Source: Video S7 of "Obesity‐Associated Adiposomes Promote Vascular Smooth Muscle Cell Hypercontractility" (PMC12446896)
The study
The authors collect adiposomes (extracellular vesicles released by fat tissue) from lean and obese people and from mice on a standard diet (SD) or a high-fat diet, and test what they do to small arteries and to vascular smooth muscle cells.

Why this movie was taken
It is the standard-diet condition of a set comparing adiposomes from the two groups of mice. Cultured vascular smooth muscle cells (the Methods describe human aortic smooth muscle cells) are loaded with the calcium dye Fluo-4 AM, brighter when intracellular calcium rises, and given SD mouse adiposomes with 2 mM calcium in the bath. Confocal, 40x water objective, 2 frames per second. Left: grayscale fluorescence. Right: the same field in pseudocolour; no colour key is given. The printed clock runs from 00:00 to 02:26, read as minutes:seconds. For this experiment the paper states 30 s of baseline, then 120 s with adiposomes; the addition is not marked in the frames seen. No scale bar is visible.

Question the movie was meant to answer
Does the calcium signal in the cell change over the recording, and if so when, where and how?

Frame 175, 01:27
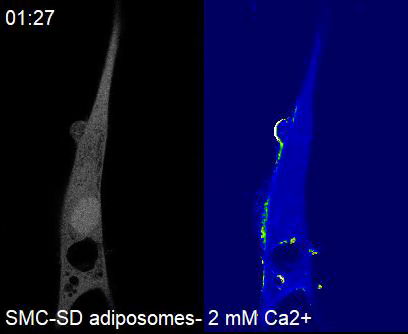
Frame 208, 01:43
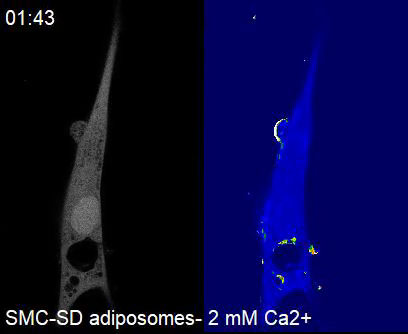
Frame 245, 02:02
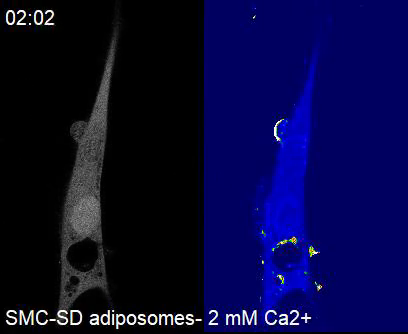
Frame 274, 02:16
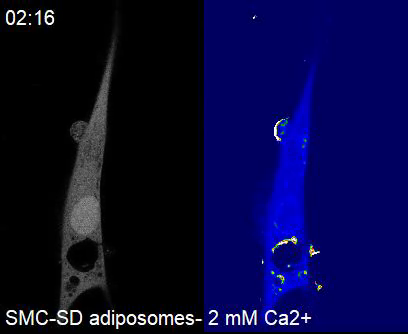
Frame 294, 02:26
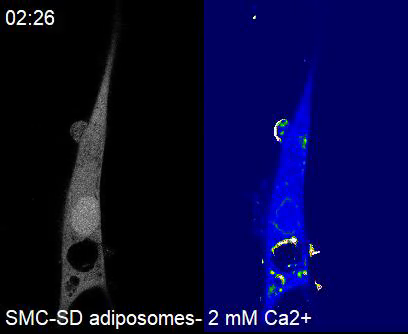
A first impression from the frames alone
Late, nearly synchronous Fluo-4 step about 100 s after the stated addition, beyond the earlier brightness-outline relation. Seen: after a slow drift, body and nucleus steepen near 130 s, are halfway at about 138-139 s and level off near 144 s at 30-40% above the start. No wave crosses the cell, the nucleus-to-cytoplasm ratio holds, and the nuclear and large-vacuole outlines are nearly steady. Known: slow store-operated or leak entry, or slowed SERCA/PMCA clearance, can raise calcium without a wave, and calcium equilibrates through nuclear pores. Inference: this may be a delayed low-amplitude calcium rise hidden under an optical drift. Thickening of the body, or dye concentration as the ends thin, is the main rival. Nothing links it to SD adiposomes without a vehicle control.

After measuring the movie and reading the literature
Late brightening: focus or calcium, not separable
In the one cell filmed, a smooth muscle cell given fat-tissue vesicles from lean mice brightens faster in the last 15 seconds, but its apparent levelling-off is frozen video, and how much of the brightening is a change of focus or cell height and how much is calcium cannot be told from this recording.

The test that would decide this, a calcium-insensitive dye or a z-stack with a vehicle control, cannot be run on these files, and Figure S5, which should plot the SD traces, could not be opened. What follows is one cell.

Seen: the cell brightens faster at the end. The nucleus gains 17% and nearby cytoplasm 12% between 130 and 146 s, and 5 of 5 thick regions gain more than in any earlier compared window. Bands along the body reach half-rise between 137 and 141 s in no order, so no wave is resolved. Two parts of the first description fail. The levelling-off is frozen video: from frame 290 the picture hardly updates, and frames 294-298 are identical inside the cell while the clock runs. The nucleus-to-cytoplasm ratio climbs from 1.36 to 1.49.

For an optical cause: early brightness follows the slice, since outline, nuclear area and nuclear brightness coincide at 0 and 70 s across the stated addition. The late change map resembles earlier drift maps (correlation 0.84-0.85) with 1.4-1.5% uniform gain left, within the drift-only range. Tip and right flank fade, and faint outside structures brighten.

Against it: outline loss in the last window is not the largest in the movie, yet interior gain is. Nuclear edge sharpness slips from 0.38 to 0.35 after 125 s and vacuole sharpness is flat, so focus does not visibly improve. Nuclear area stops growing near 138 s. Excess over prediction depends on the focus proxy: highest-ranked in 3 of 5 regions for outline, 2 of 5 for tip light, 3 of 5 for right flank, 5 of 5 for left flank and for nuclear area. It lies between about 2% and the whole rise.

A true response looks different. In S8 brightness rises up to 17% per second and the nuclear ratio goes from 1.26 to 2.0. Of two opened movies lasting past 130 s, none has a late slow rise; three others end near 100 s and cannot tell.

The text read treats SD as the low-response condition and mentions no late rise. Figure 5 shows a few late climbing ROI traces in the human set, while the lean core in S4 dims. Axial motion mimicking activity is known. I still favour focus or height change, about 55%, with about 35% for a real calcium component. Cause is untested, and nothing links the rise to adiposomes.

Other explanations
A. Slow true calcium rise added to drift: about 35% as a real component of at least 3%, about 15% as the main cause. For: (a)-(e) above; nine bands rise within about 4 s. Against: map fit leaves 1-2%; with outline or tip light as proxy, mid-body and fork base do not exceed earlier windows; the validated S8 event is unlike it, up to 17 %/s with nucleus/cytoplasm 1.26 to 2.0 (log slope 0.52), whereas S7's late slope, 0.21, equals its drift period, 0.26, though a small rise need not carry that signature.
B. Active thickening or rounding, or dye moving inward, counted apart from drift: about 20%. For: total light, 462-486 thousand until 136 s, rises to 516, which a thicker cell could give. Against: moving dye alone should not raise the total; nucleus and vacuole centres do not approach. Change of height without in-plane shortening looks the same as stage drift here.
C. Laser or detector gain change: about 5%. Background is clipped to zero, so it cannot be tested. For: such whole-cell steps occur in the set (a body box in S5 falls from 104 to 78 in its last frame); the debris also brightens. Against: the rise is gradual and edges fade.
D. Video encoding: makes the plateau (shown), not the rise, which runs through changing frames 262-290.
A may coexist with drift, so figures are not exclusive.

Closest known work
Nearest opened: PMC12446896 (source). Same experiment; treats SD as the low-response condition and does not mention a late rise in the text read. Left as new, if real: a slow, wave-free rise in 1 SD-treated cell, with Figure S5 unseen.
PMC7318612 (opened): axial shifts change fluorescence of calcium-reporter ROIs; a second activity-independent channel is used to correct them. Same problem; differs in being two-photon imaging of synapses in mice.
PMC4405540 (opened): Fluo-4 nuclear and cytoplasmic transients synchronised, nucleus slower, in cardiomyocytes; differs in cell and time scale.
PMC3967686 (opened): large Fluo-4 rises (5 F/F0) with contraction in urethral smooth muscle under high potassium; no such shortening here.
PMC2763293, PMC6328863 (abstracts only): ratiometric versus single-wavelength dyes; store-operated entry in aortic smooth muscle. No hit in six searches described this event.

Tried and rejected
Whole-series fit of brightness on outline: the final residual halves with a quadratic, so replaced by 15-s-ahead prediction with control windows. Relying on outline alone as focus proxy: rejected after five proxies gave different answers. My first conclusion, that most of the rise is focus at 75%, was lowered because edge sharpness and the nuclear-area and left-flank proxies went against it. Nuclear-area and left-flank proxies are not taken at face value: nuclear area is flat near the mid-plane, where it stops reporting depth, and the left-flank box mixes edge fading with interior brightening. Nucleus/cytoplasm ratio: works on S8, too noisy in S7 (30-frame slopes -0.85 to 0.95). Background as lamp reference: clipped to zero. Photon noise: compression correlates consecutive frames at 0.9. Pseudocolour: exaggerates edges dim in the first frames.

